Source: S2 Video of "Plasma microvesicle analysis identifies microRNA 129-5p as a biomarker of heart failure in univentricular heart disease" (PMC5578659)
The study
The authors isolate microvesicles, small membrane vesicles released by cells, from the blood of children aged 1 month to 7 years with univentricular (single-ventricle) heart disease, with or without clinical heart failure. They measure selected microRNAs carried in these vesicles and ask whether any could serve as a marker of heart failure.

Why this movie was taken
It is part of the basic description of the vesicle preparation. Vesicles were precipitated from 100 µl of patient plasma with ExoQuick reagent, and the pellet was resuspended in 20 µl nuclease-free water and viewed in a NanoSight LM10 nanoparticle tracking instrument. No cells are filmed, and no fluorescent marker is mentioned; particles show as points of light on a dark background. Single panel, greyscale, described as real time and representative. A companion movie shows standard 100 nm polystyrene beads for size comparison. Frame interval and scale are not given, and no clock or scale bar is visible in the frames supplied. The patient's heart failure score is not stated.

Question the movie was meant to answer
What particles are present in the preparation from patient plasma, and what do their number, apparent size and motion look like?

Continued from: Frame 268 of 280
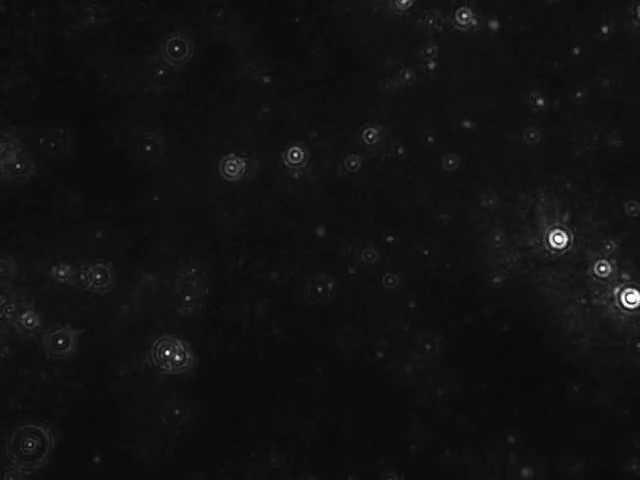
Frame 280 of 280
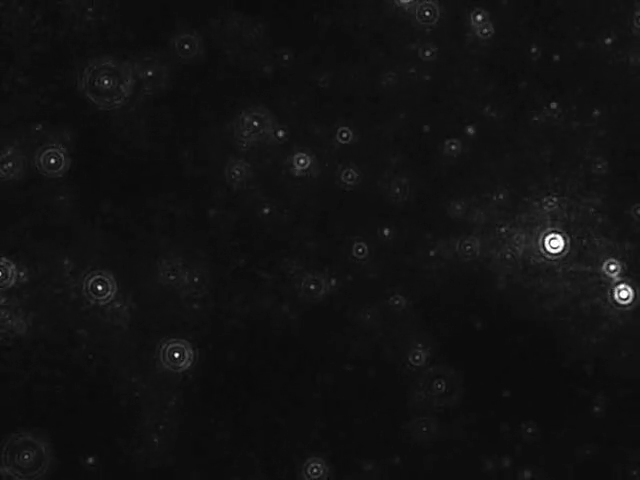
The suspended particles keep diffusing independently to the end. In the upper middle, one steps leftward while its neighbour drifts slightly downward, showing neither attachment nor shared flow. My aggregate candidate left of centre loses its remaining ringed scatterer within about two frames, briefly shows two weak points and ends faint, so several unbound particles overlapping for a time explain it at least as well as one lasting clump.

The overlapping scatterers at lower left become mainly one point, show a weaker companion, nearly vanish, then return as one. This is neither fusion nor rupture; probably one partner left the layer, or a clump turned. The lowest strong scatterer on the right resolves into two or three points, then ends as one. The brightest there dims as its neighbour strengthens, then saturates again in the last frame, so illumination did not simply dip.

The movie therefore supports a mostly dispersed, freely diffusing submicron population, perhaps with some clumps. On average its particles spread at roughly two thirds of the rate of the 100 nm beads in the companion movie, so they are probably somewhat larger, if both were recorded alike. Vesicle identity, cell of origin, microRNA content and any link to heart failure need other evidence.

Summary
Cells shed membrane vesicles into blood. Here they were precipitated from a child's plasma, probably with lipoproteins, protein complexes and a little free microRNA [PMC10366660, PMC7457927], and suspended in water. Water molecules jostle each particle, and its scattering depends on size, composition, orientation and depth. No clock is given, so times are frame numbers.

At frame 1 a few strong scatterers lie among many weak ones. One field is followed throughout, except that frame 87 is a single stray frame from another field; frame 88 resumes the particles of frame 86. Particles wander in different directions, and their mean squared displacement grows in proportion to time, as free diffusion predicts; a common drift is only about a twentieth of a typical step per frame. The bright set turns over, and the right-hand scatterer nearly vanishes and recovers repeatedly (45–86). Close groups form and part: the right-hand group separates by 174, and a row near the centre disperses after 244. A group left of centre persists from 174 while creeping slowly, then simplifies and fades by 280. No vesicle release, fusion or rupture is demonstrated.

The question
The movie answers this partly. It shows mostly dispersed particles moving by diffusion (1–86 and 88–280), about 30 distinct at a time in this field. Glare, focus and turnover make that a poor measure of concentration, and frame 87 must be left out of counts and tracks. Rings and brightness do not give diameter, and the wide range of brightness does not prove a mixed population, since uniform 100 nm beads look as varied. Motion says more: the plasma particles spread at roughly two thirds of the beads' rate, which would mean an average hydrodynamic diameter near 150 nm if scale, frame interval, temperature and viscosity were the same; this is not stated. Brightness does not predict mobility. Some clumps are possible but none is proven. The movie cannot show whether particles are vesicles, their cell of origin, their microRNA or any link to heart failure.

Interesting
1. Some particles lose and regain most of their scattering almost in place (56, 60, 86, 124–125). Beads also flicker, but the strongest ones change more than twofold between frames in under 2% of steps, against about 12–20% for the strongest plasma particles. Tumbling irregular clumps could explain the excess, as could differences in focus, saturation or interference between neighbours. Confidence is high for the swings, low for the cause. Depolarised scattering, cryo-electron microscopy and beads recorded at matched focus would test it.

2. Some weak scatterers move little (27, 110). They may be large vesicles with dilute contents, perhaps swollen in the nuclease-free water, or wall-bound bodies. A dim, slow body also appears in the bead movie, so this need not concern vesicles. Confidence is low. Tracking diffusion against scattering in water and isotonic buffer would help.

3. The group left of centre stays together while its pattern changes (174–244), then fades (268–280). It creeps about as far as an average particle, so it is not fixed to the chamber. It may be a precipitation-induced aggregate, which would bias vesicle counts, or chance overlap; a close pair near the top that turns between 182 and 199 poses the same question. Confidence is low. Dilution, detergent, lipid and protein labels, and vesicles isolated by size-exclusion chromatography would discriminate.

